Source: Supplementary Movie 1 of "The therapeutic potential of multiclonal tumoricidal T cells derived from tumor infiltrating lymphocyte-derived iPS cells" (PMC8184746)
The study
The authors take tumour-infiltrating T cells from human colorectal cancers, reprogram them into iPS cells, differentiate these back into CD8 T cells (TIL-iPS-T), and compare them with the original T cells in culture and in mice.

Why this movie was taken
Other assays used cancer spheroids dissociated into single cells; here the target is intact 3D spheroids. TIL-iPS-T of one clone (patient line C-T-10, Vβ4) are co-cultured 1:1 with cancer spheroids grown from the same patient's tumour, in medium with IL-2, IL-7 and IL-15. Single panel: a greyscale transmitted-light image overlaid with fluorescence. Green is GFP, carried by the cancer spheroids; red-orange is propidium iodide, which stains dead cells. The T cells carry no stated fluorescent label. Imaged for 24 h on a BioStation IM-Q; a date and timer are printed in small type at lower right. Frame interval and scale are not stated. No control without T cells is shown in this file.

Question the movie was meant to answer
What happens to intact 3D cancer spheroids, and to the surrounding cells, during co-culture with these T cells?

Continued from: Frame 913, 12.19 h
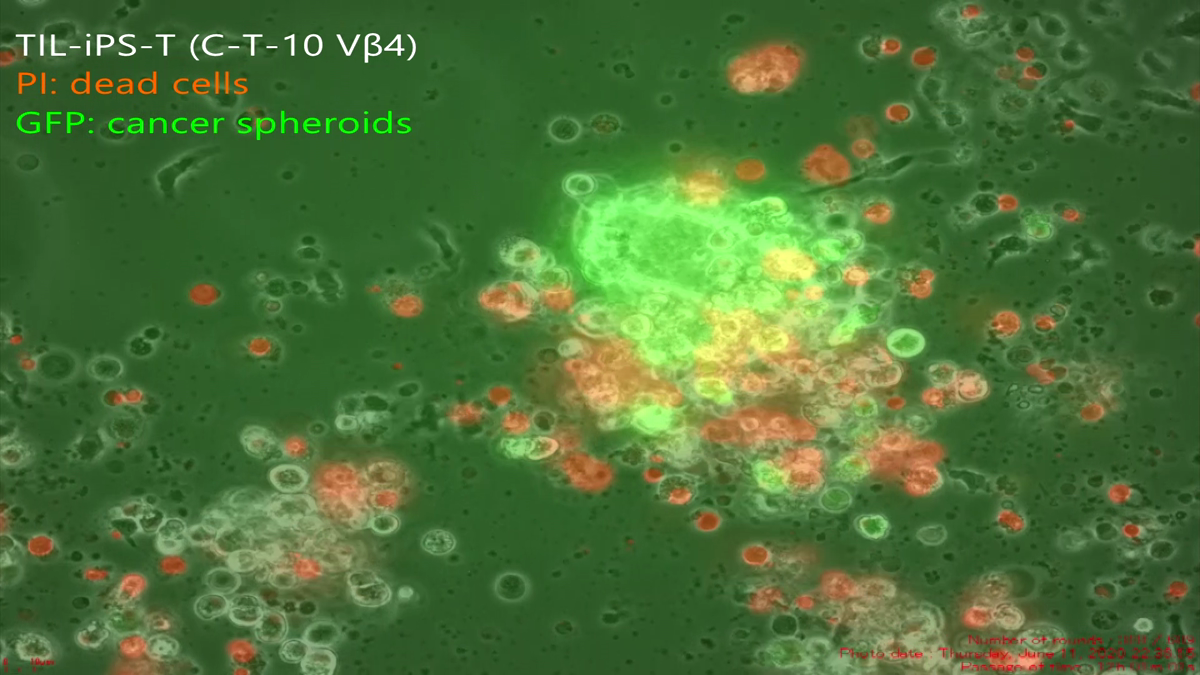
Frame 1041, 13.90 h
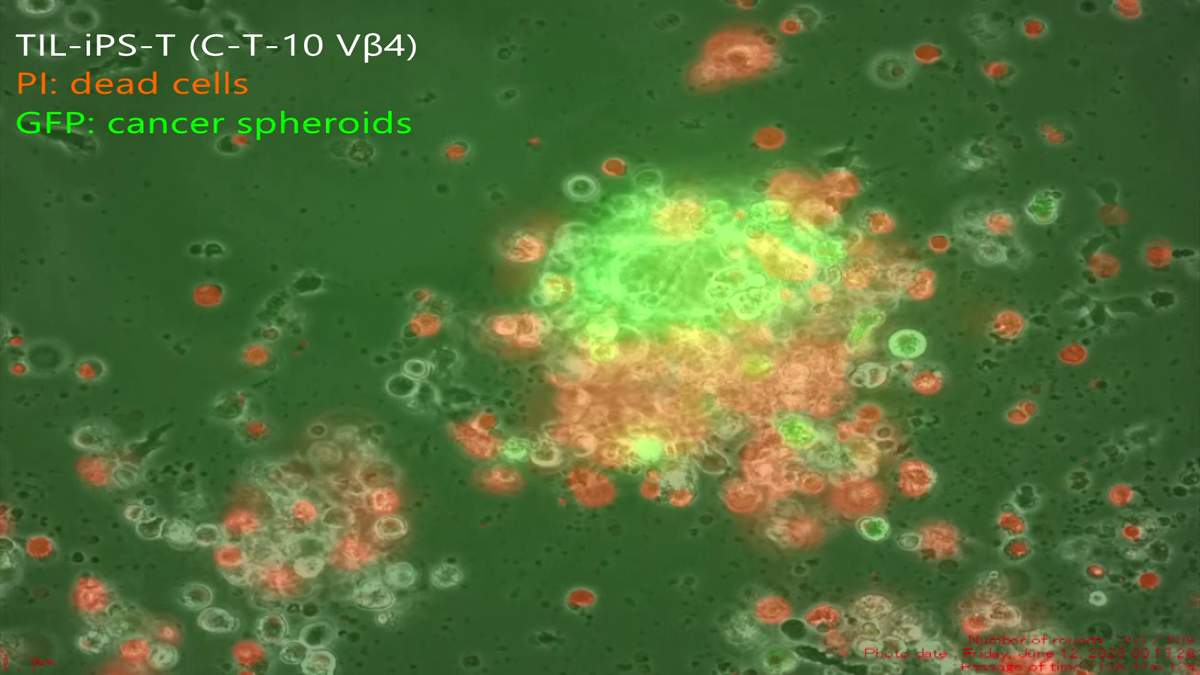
Death is now overtaking the loosened tissue, while the compact epithelial remnant largely survives. The GFP-bright tongue below the remnant shrinks between 12.47 and 13.04 h, and PI then spreads from separate patches into an almost continuous mass by 13.9 h; the largest continuous PI-positive region roughly doubles in area after 12.6 h. Probably many cancer cells there lose membrane integrity, leaking GFP as PI enters. Its diffuse PI could also include stacked dead cells or DNA released by lysed ones, and dead T cells may contribute. A small GFP-bright clump persists within it, so loss is not complete.

The remnant's layered oval wall is clear again at 13.3-13.6 h, so its cohesion outlasts the loosening around it. By 13.9 h rounded, granular cells crowd its right half and its contour blurs, from renewed shedding or defocus. The PI-positive body that had moved off lies against the upper-right margin again by about 12.5 h and joins other dead cells there.

The GFP-poor cluster gathers into a rounder clump with PI-positive cells scattered across it. No killing contact is resolved.

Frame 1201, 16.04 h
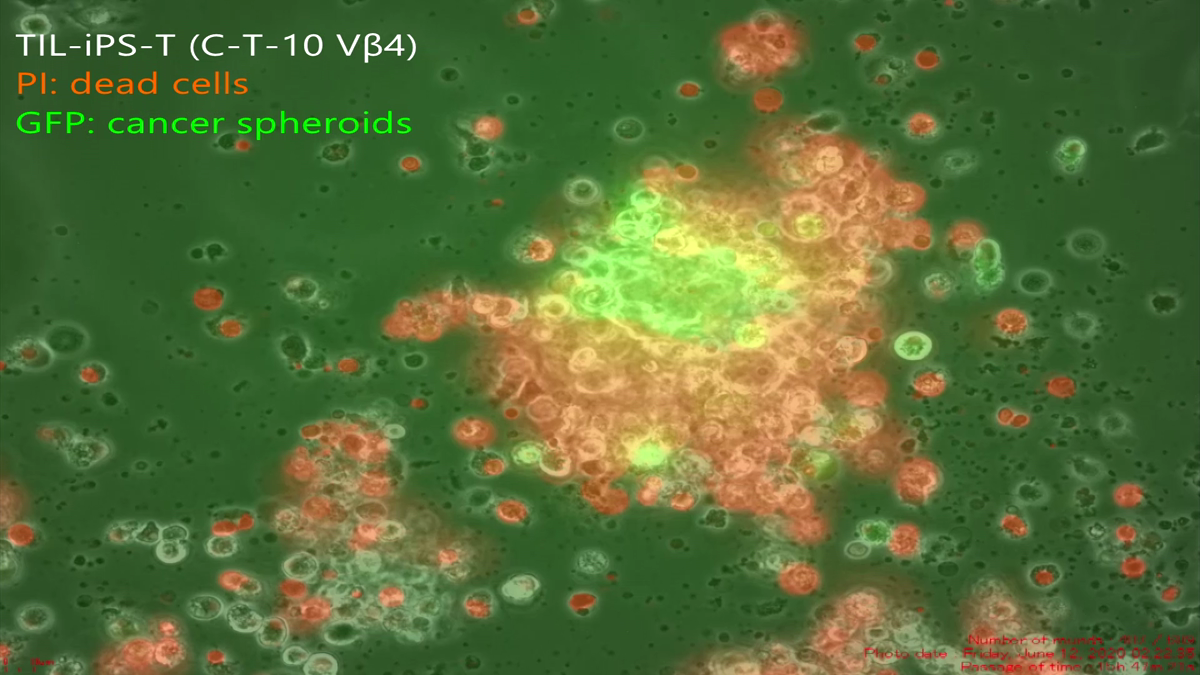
The compact epithelial remnant is now dying as well, mainly from its right side inward. PI overlaps its upper right by 14.26 h. Its layered left wall persists until about 15 h; then rounded, GFP-positive cells bulge from the upper left, which makes the outline ragged around a shrinking GFP-bright core. Cancer cells along the right-hand front are probably losing their membranes, so GFP leaks out while PI enters. Dead cells sliding over the remnant could mimic this, but unlike earlier turning, GFP does not return to the right side over two hours. A bright clump below and a detached, PI-negative cell to the right keep their GFP, arguing against bleaching.

The PI-positive collar now nearly encloses the core and contains many rounded, swollen-looking cells, consistent with late lysis after separation. It also broadens as dead cells gather at its upper right and left, so not all its growth is new death. Elongated presumed T cells pass the upper margin, but far fewer lie free than in the first hours; they may have entered the mass, rounded up, died or left. No killing contact is resolved. The GFP-poor cluster still contains many PI-negative cells.

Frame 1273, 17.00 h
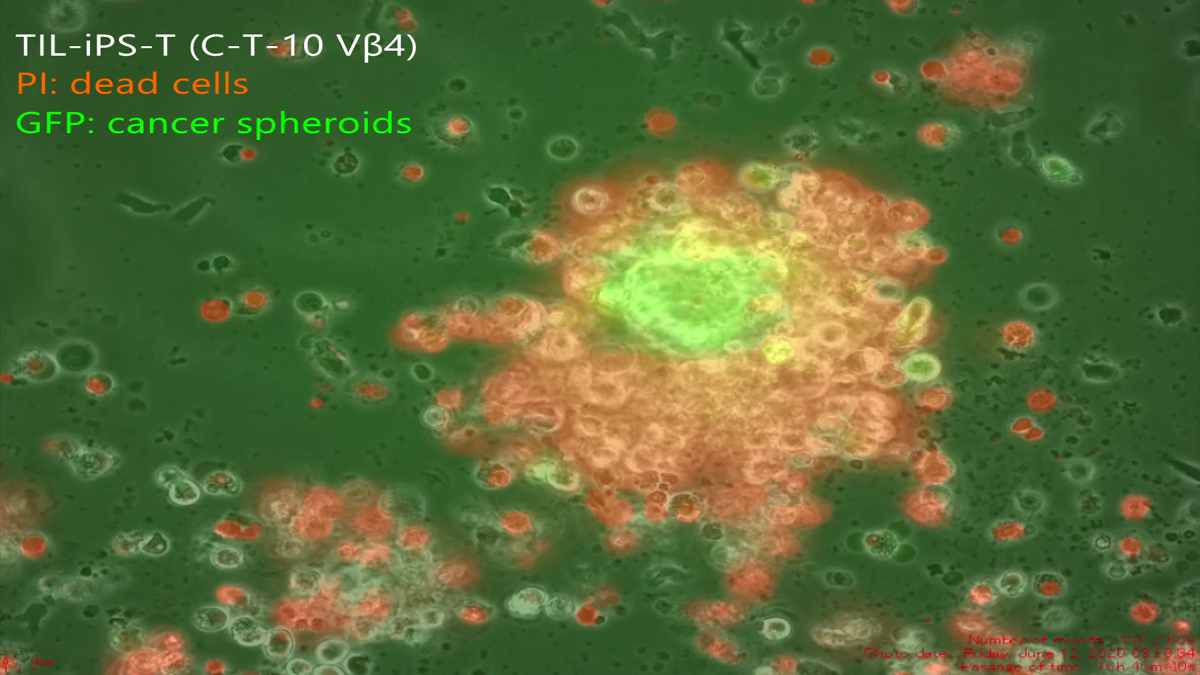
The dying collar now closes around the cancer spheroid's last GFP-bright core. At 16.04 h loose GFP-positive cells still form its upper-left flank. Between about 16.2 and 16.3 h their GFP is lost as PI rises there, and neither change reverses, while the core is left as a smaller, smoother oval. Some flank cells probably lost their membranes, but the collar's upper-right projection also draws in, so turning or dead cells piling over the flank could explain part of it. The smoother outline suggests that a cohesive remnant persists beneath the loose cells.

The GFP-bright clump below fades by about 16.5 h, probably by lysis or burial. An elongated GFP-positive cell moves down the collar's right side, joins a rounded GFP-positive cell already there and overlaps PI from 16.7 h. That could be death or merely stacking, since its rounded neighbour remains GFP-positive and PI-negative. Diffuse PI also increases in the GFP-poor cluster. Elongated presumed T cells remain nearby, but no killing contact is resolved.

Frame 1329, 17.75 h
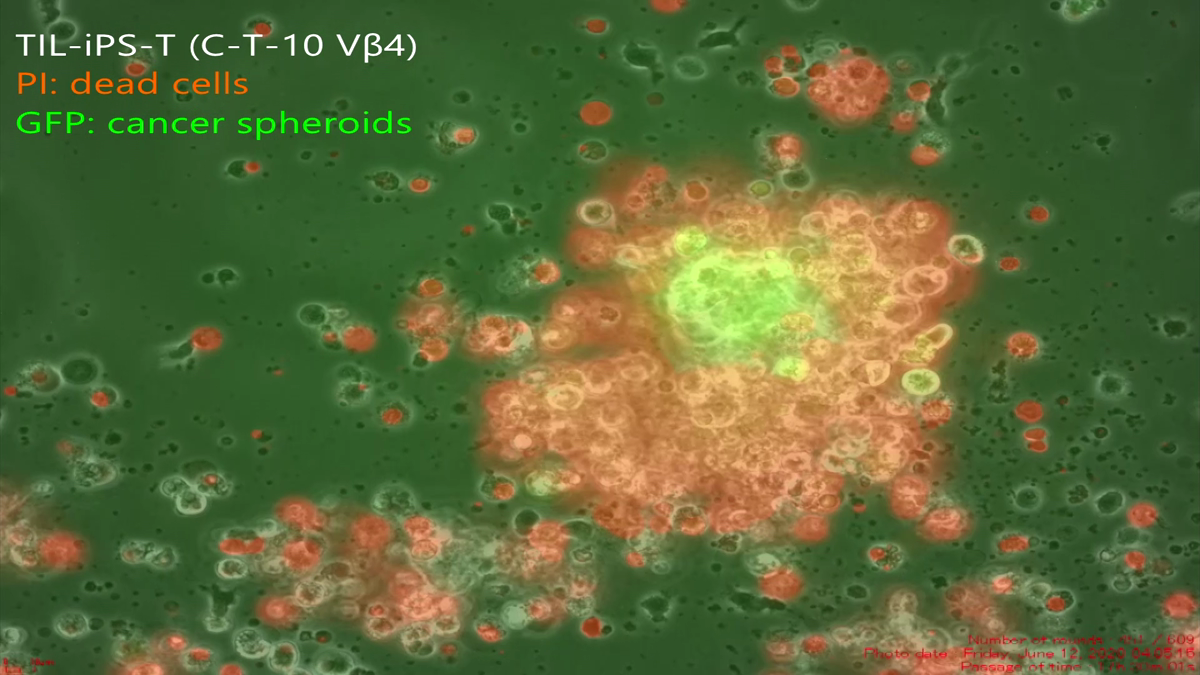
The cancer spheroid's last GFP-bright core is being reshaped inside its dead collar rather than clearly dying further. Its left end draws into a point by about 17.4 h, then retracts or detaches. By 17.63 h the core is rounder and displaced rightward, and a GFP-positive cell stands out at its upper-left edge by 17.75 h. Weakened adhesion probably lets the core turn and shed cells, although collar movement could pull it too.

The collar opens beside the core's left flank, its left arm breaks into separate PI-positive cells, and its lower projection draws in. Dead cells no longer grip one another strongly, so the collar can be rearranged without new killing. The right-hand GFP-positive cell overlapping PI keeps its GFP, favouring stacking over recent membrane failure; its rounded neighbour still excludes PI.

The GFP-poor cluster spreads into looser groups. A few elongated presumed T cells remain, but no killing contact is resolved.

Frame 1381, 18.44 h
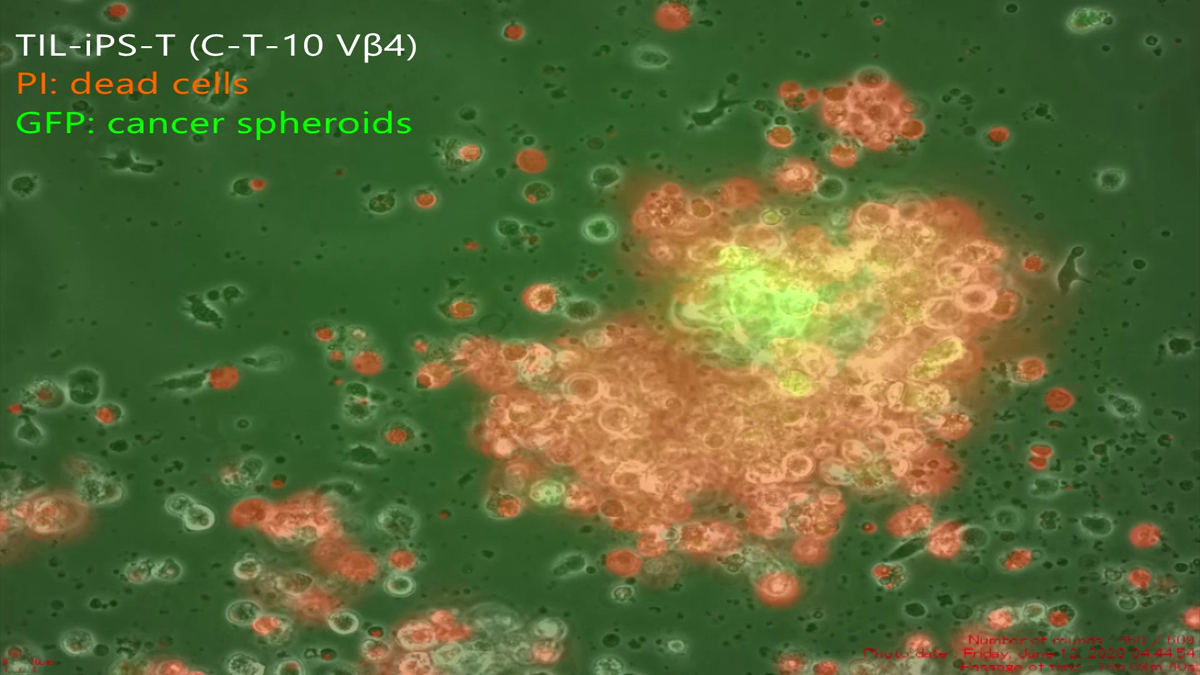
The cancer spheroid's last GFP-bright core is losing its compact form again. Rounded GFP-positive cells bulge from its upper edge by about 18.1 h; then from 18.3 h the bright area contracts and dims, and GFP becomes patchy on its right, where PI overlaps. Junction loss followed by membrane failure and GFP leakage would fit, but tilting or burial under dead cells could look similar, as it has before.

Beside the right collar, the rounded cell that had excluded PI loses its distinct GFP outline after 18.2 h, while its elongated neighbour keeps some. The rounded cell has probably lysed or been covered. A GFP-positive cell at the lower-left rim stays PI-negative throughout, so nearby death does not kill every cancer cell at once.

The collar's left gap closes as dead cells regroup. A presumed T cell briefly touches this margin around 18.2 h, but the collar there was already PI-positive. The GFP-poor cluster breaks up further and drifts away.

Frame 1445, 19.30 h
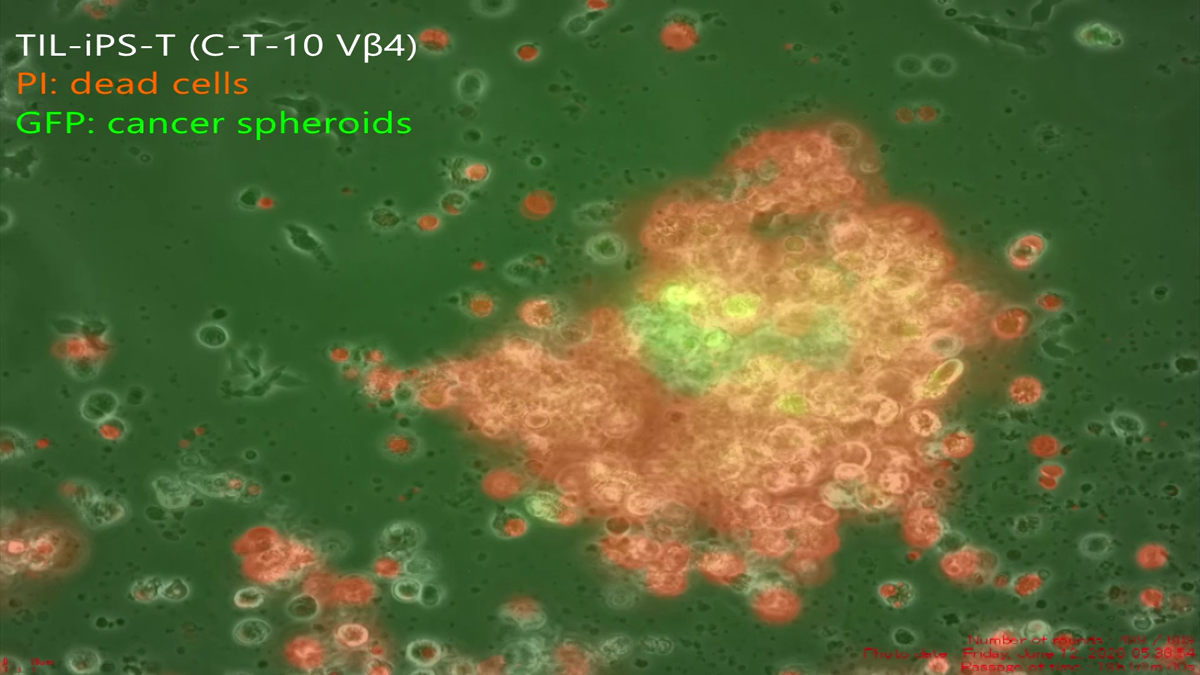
The cancer spheroid's last GFP-bright core is breaking down into a dim patch with a few brighter cells. It keeps a pointed left end until about 18.7 h, shifts left and spreads by 18.87 h, then loses brightness. By 19.30 h only a few bright, rounded cells stand out along it, with a faint GFP band reaching into the PI-positive tissue. Failing junctions probably let the core spread. Its GFP falls without PI rising in the same patch, however, so simple membrane failure is not the best fit: the core may be sinking under other tissue or out of focus, or losing GFP before PI enters. The compact form has not returned by the end.

The collar grows partly by gathering cells already dead: the PI-positive clump above approaches and fuses with its upper margin between 19.15 and 19.30 h, and dead cells join its left arm. The elongated cell at the right keeps its GFP outline, again favouring stacking over lysis there. A presumed T cell lies beside the clump just before fusion and might tug it, but this contact cannot show killing.

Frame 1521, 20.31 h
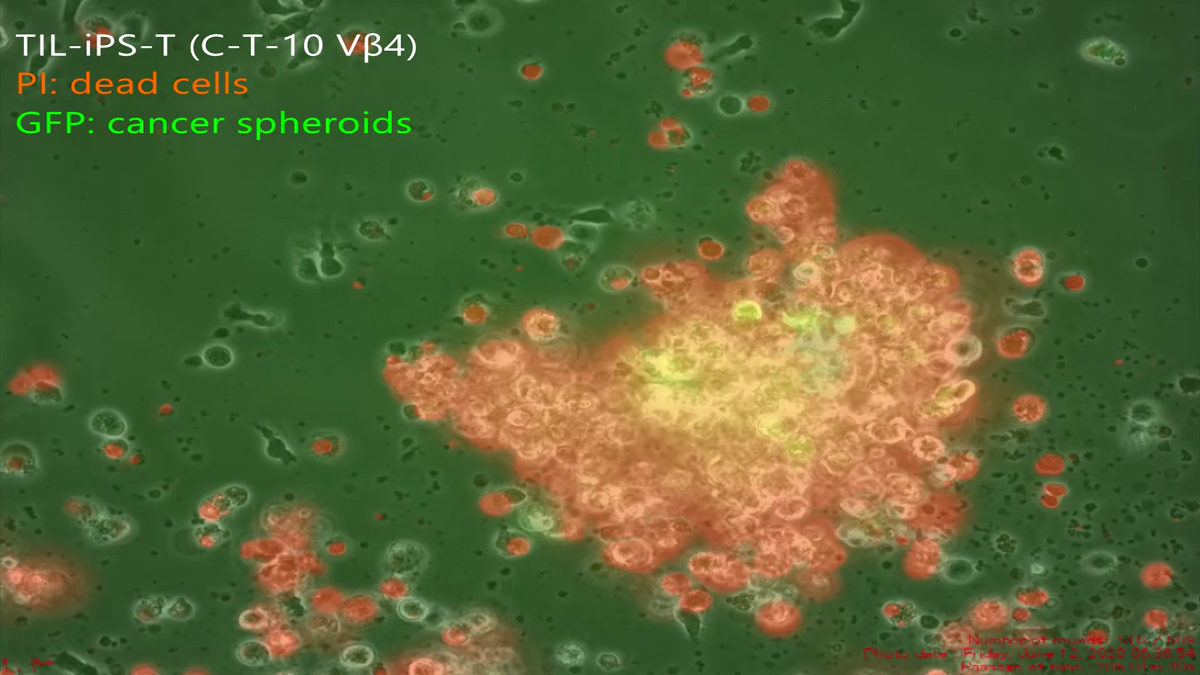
PI-positive tissue now covers most of the cancer spheroid's last GFP-bright core, through membrane failure, burial or both. The PI-poor core is a curved band by 19.47 h and thins until 19.63 h. Most of its left part then becomes a broad GFP–PI overlap within about fifteen minutes, leaving a small patch on the right by 19.98 h. So rapid a change across a whole region suggests that dead cells closed over it. GFP persisting in the overlap could also mean that cells admit PI before their GFP has fully escaped. A small GFP-rich spot returning on the left by 20.31 h shows that some overlap is probably stacking.

Individual survivors remain: one rounded cell at the core's upper edge stays GFP-bright, and the GFP-positive cell at the lower-left rim still excludes PI. The clump that joined above narrows into a knob but stays attached, so dead tissue still clings together weakly. Presumed T cells stay elongated and change position, but no killing contact is resolved.

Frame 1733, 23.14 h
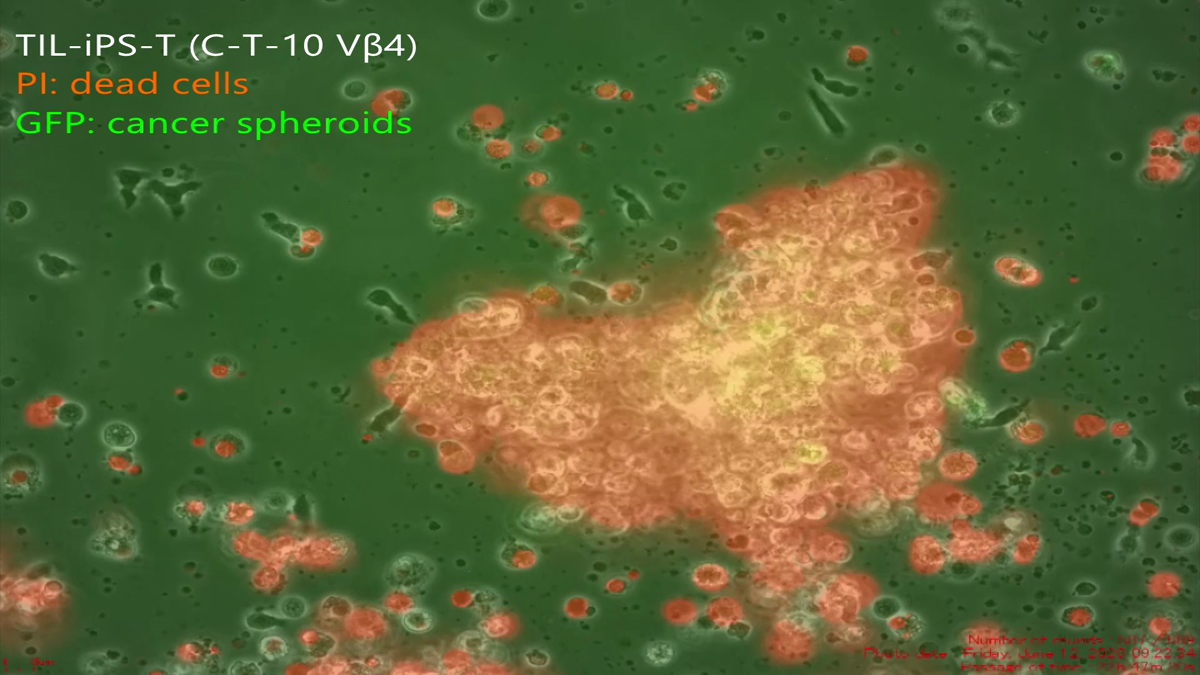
The cancer spheroid no longer has a PI-poor core. A PI-poor patch with one GFP-bright cell reopens on its right at 20.6-20.9 h and is gone by about 21.5 h. The centre is then a diffuse GFP–PI overlap, and no cohesive GFP-bright patch returns. This lasts through further reshaping, so membrane failure now explains it better than temporary burial, though some living cells may be hidden. GFP left in the overlap could be protein trapped in dying or packed dead cells.

A rounded GFP-bright cell at the core's upper edge fades, reappears by 21.9 h and is lost by 23.14 h, so dead neighbours probably cover it at times. The lower-left rim cell dims at the end but still excludes PI. At 23.13 h the elongated GFP-positive cell that had overlapped PI at the right margin swings out of the mass, its free end largely PI-negative, so its overlap was mostly stacking. A presumed T cell touches this end and might be pulling it.

Dead tissue stays sticky: the notch beside the left arm deepens, then fills, and the upper knob broadens into a lobe. PI-negative, elongated presumed T cells keep changing position, so some survive while the tumour dies. Some touch the left tip, but that tissue was already dead; without a control, the killing remains inferred.

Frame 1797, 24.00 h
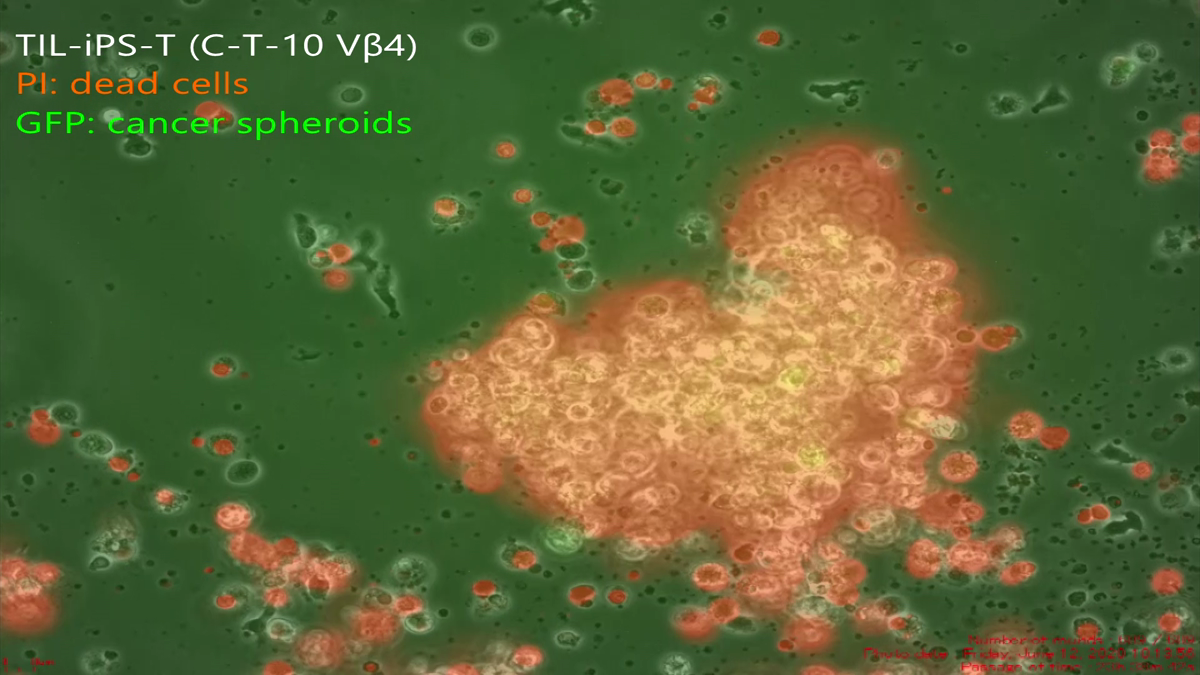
The cancer spheroid ends as a sticky mass of mostly dead cells with a few survivors. The central GFP–PI overlap, still brightest at 23.14 h, fades and spreads, leaving only small GFP-rich spots by 24.00 h. No cohesive epithelial core returns, which supports widespread membrane failure, with leftover GFP slowly escaping or held in packed cells.

Survivors lie at the edge. The elongated GFP-positive cell at the right stands clear of the mass and PI-negative by 23.29 h, returns to the margin by 23.45 h and is pale by 24.00 h; it may be dying or partly covered. A presumed T cell touched it as it came free, but no synapse is resolved. The lower-left rim cell brightens again by 23.29 h and excludes PI to the end. PI-poor cells also remain in the upper notch, but their identity is unclear.

The mass still moves: its left tip draws in, the upper lobe rounds into a dome, and the lower projection loosens. Weak adhesion among dead cells, perhaps with tugging by T cells, could do this without new killing. Elongated presumed T cells touch the left tip until about 23.85 h and stay motile elsewhere, but far fewer lie free than at the start. Some T cells outlive the tumour, yet this movie cannot show whether killing was selective or caused by T cells.

